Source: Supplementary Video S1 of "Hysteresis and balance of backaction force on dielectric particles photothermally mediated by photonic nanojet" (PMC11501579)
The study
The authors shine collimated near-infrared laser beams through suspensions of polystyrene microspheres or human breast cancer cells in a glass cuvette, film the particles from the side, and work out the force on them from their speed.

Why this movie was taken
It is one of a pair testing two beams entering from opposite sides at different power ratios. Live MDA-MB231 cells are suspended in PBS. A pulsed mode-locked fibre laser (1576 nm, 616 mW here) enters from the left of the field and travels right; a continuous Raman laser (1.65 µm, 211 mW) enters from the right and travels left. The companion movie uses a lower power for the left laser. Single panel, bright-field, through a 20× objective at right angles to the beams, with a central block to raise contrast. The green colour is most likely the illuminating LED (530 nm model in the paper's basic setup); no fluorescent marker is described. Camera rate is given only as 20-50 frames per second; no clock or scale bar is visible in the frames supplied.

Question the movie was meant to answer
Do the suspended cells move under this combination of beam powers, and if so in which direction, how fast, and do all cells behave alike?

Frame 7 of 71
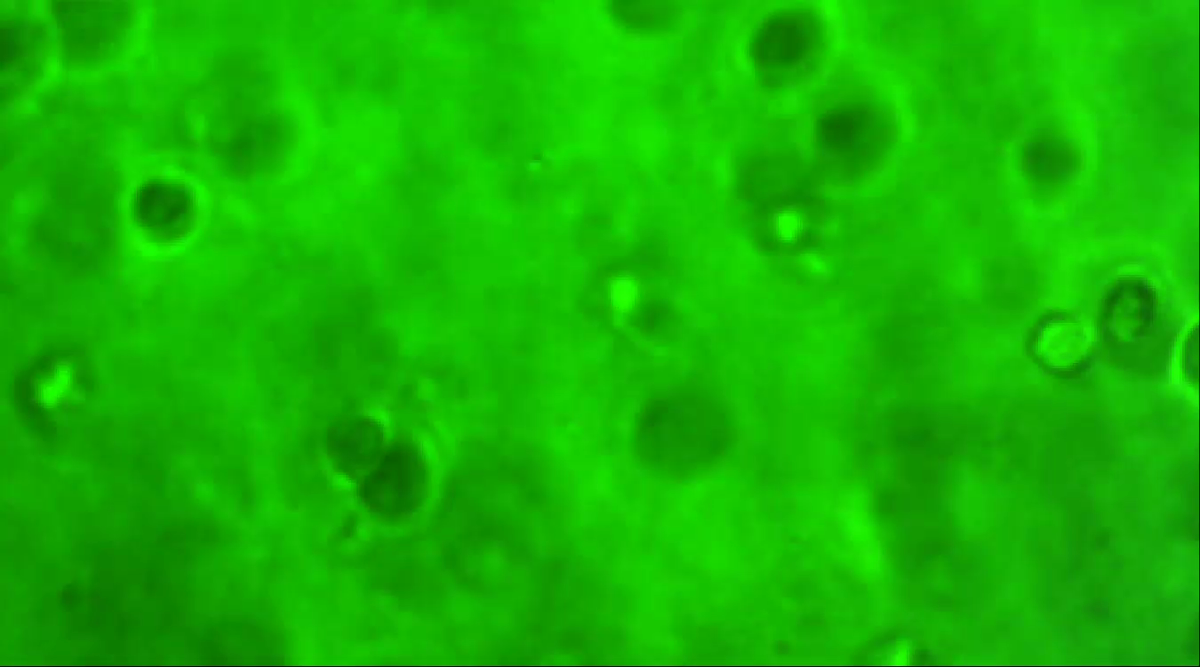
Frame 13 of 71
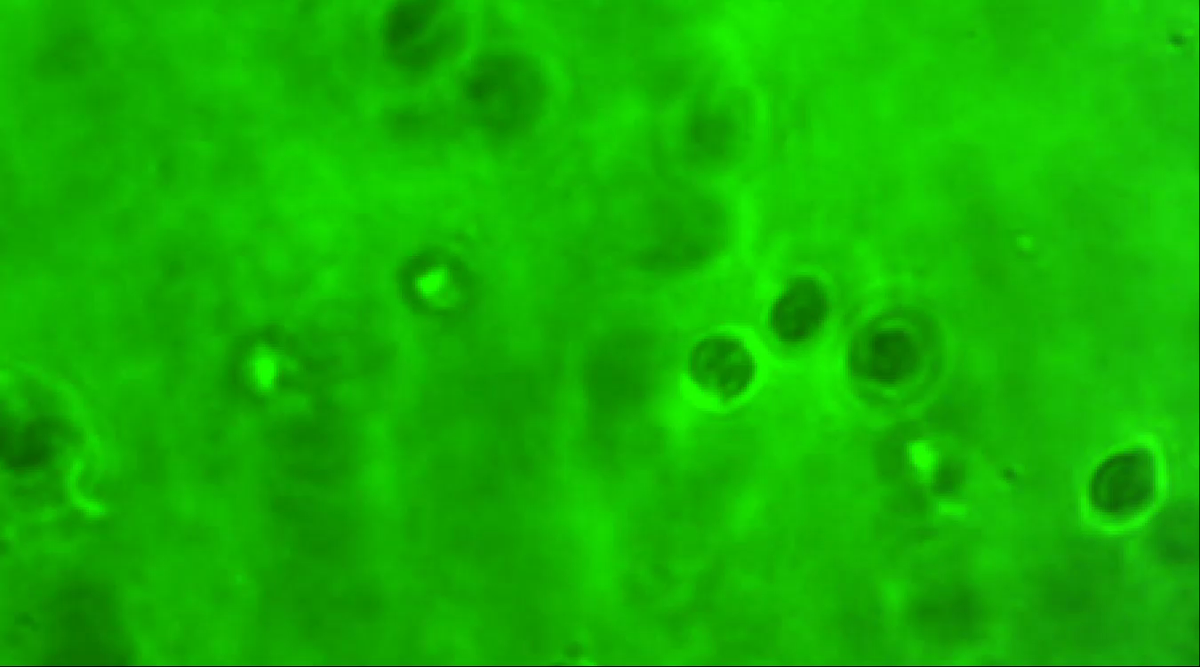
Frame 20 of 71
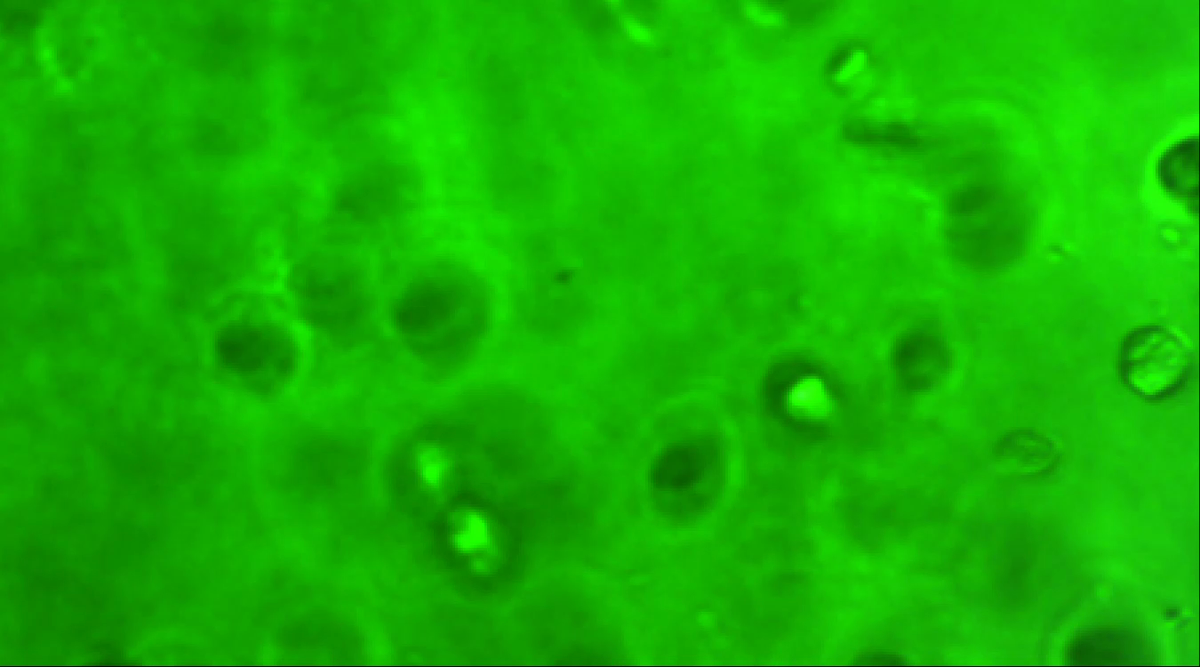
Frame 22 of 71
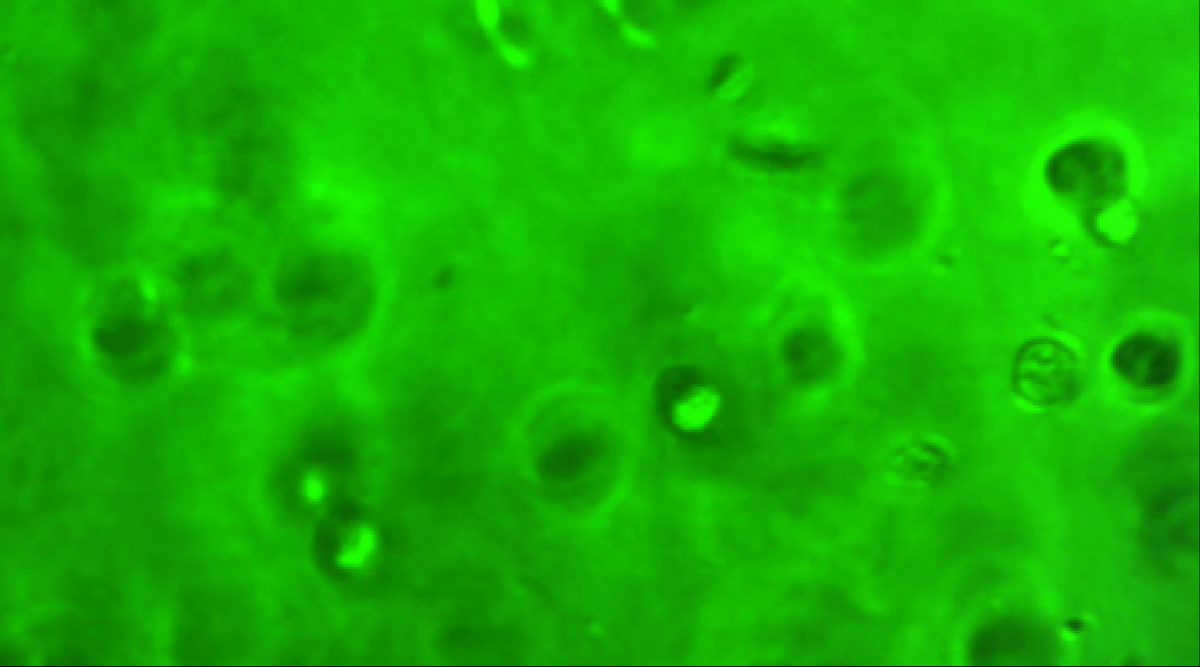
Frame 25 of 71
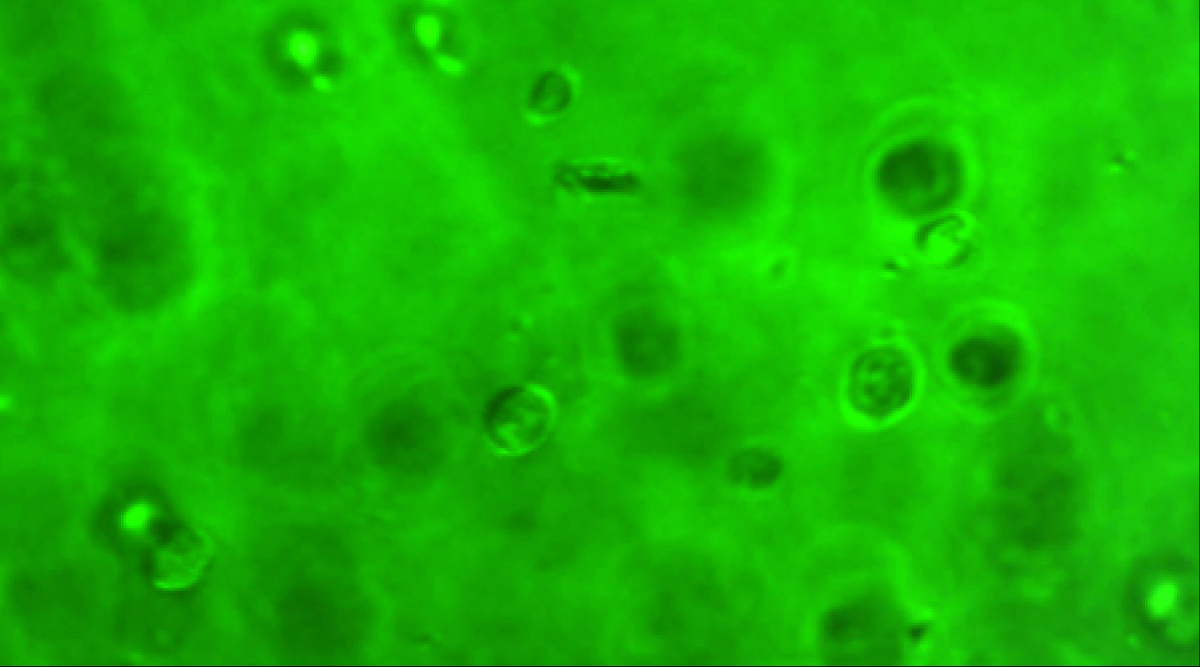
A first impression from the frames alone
Vertical motion reverses close to the focal plane, and cells cross that plane in one direction. Seen: bright-centred cells sink, focused cells stay nearly level and blurred dark cells rise. Followed individuals pass through these states in that order. Inference: the buffer turns about an axis roughly along the beams while also travelling along them, so paths are helical or part-helical. A symmetric warm plume centred on the focal plane should rise there and fall on both sides; the observed pattern is instead antisymmetric, level in focus and rising on only one side. This suggests that the rising limb, and perhaps the heat source, lies toward the post-focus side, with the imaged region in the lower part of a roll. Heating itself is not shown, and which side is nearer the objective is unknown.

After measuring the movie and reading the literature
Cells drift down, through focus, then up
In one film, cells streaming towards the stronger laser also pass one way through the microscope's focus, moving down the picture before and just at focus and up the picture well after it, as if carried by liquid that turns as it flows.

Said first: no beam-off film, depth calibration, temperature record or second high-power film exists, so the cause is untested, and the pattern is known from one film only.

That film shows breast cancer cells streaming left, towards the stronger laser, at about 57 pixels per step. The first reader noticed that they also move down or up the picture according to focus. This is real. After correcting for one duplicated frame and seven gaps, bright-centred cells moved down relative to blurred dark cells in 62 of 62 frames holding both, by a median of 15 pixels per step. Image position does not explain it. Of the 40 highest-contrast tracks, 38 accelerated upwards; of the 36 well-fitted ones, 35 did. Cells go from bright and sinking, to granular and still sinking, to dark and level, to blurred and rising. All 8 clean crossings of focus run bright to dark; two apparent reverse crossings were tracking slips. Two corrections: cells in focus still sink at 4-5 pixels per step, and 20 of 21 reversals come later, in the dark state. One blurred dark track runs the other way and is unexplained. 'Sink' assumes an upright image.

The companion film, with the left laser at 143 mW, lacks the pattern: 43 of 87 frames, median difference zero, where proportional scaling predicts about 2 pixels per frame, and no clear crossing. A fixed camera tilt is therefore not the sole cause.

The best explanation, an inference, is liquid circulating across the beams while flowing along them, giving corkscrew arcs. One piece of debris moves the same way. Laser heating is the likely driver, but stirring or evaporation in the open cuvette is not excluded. I do not support a heat source on the post-focus side: one roll of any origin looks the same, and acceleration does not vary enough with height to place an axis.

The paper describes the cells as moving in parallel to the source; my keyword searches found no mention of convection or vertical motion. All five figures were viewed. The cell circled in Fig. 4c climbs and blurs, without comment. Laser-driven convection that moves particles differently at different depths is known, nearest in PMC7644619, so this is a new case of a known kind. Its interest is practical: a force worked out from cell speed assumes still liquid, and this film suggests that the liquid was moving.

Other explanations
1) Camera or beam tilt: could give one-way crossing but not opposite vertical speeds by depth; with reversed flow in S2 it predicts reverse crossings over similar travel, and 0 clear ones were found. Sole cause 0.05.
2) Defocus image shift: excursions exceed 100 px with smooth acceleration and no dependence on image height. 0.03.
3) Cell type: 8 single cells change from bright to dark while their motion slows or turns. 0.01.
4) Residual stirring, or evaporation-driven flow in the open cuvette, not caused by the lasers: same kinematics, not excluded; absence in S2 does not decide, because the order and delay of filming are unknown. 0.3.
5) Depth-dependent optical force on each cell: needs a transverse force that changes sign with depth; only one non-cell object was tracked against it. 0.07.
6) Tracking artefact: excluded for the inspected cells by galleries and fits with rms 1-2 px; it does explain the 2 reverse crossings.

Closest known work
Nearest, PMC7644619 (opened): laser-heated nanotube clusters drive convection; particles at different heights move in, up, out and down again, and Jurkat cells are gathered. Same: depth-dependent circulation in laser-heated liquid. Differs: local absorber, thin chamber, no drift along a collimated beam. Left as new: only the instance, a down-then-up path through focus in a counter-propagating-beam cell film read as nanojet pulling.
PMC8012589 (opened): holographic 3D tracking round a plasmonic heater, strong upward flow with weaker return. Differs: surface heater.
PMC7618173 (opened): defocus tracking of laser-tuned thermoacoustic rolls. Differs: sound-driven.
PMC11501283 (opened by keyword): same group's later pulling paper; no treatment of convection found by keyword.
The group's 2020 ACS Photonics paper was not available.

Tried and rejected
First tracker gave no output and was rewritten. Pooled patches gave a weak relation (rho 0.12); centred, high-contrast cells were used after that, so the strong counts apply to those. Image position as cause: rejected. Nearby roll axis: not detected. Reversal exactly in focus: rejected. Automatic crossing counts in both films were unreliable on inspection: 8 of 16 good in S1, 0 of 21 in S2. Dropping poorly fitted tracks helped the claim slightly: 38 of 40 before, 35 of 36 after.

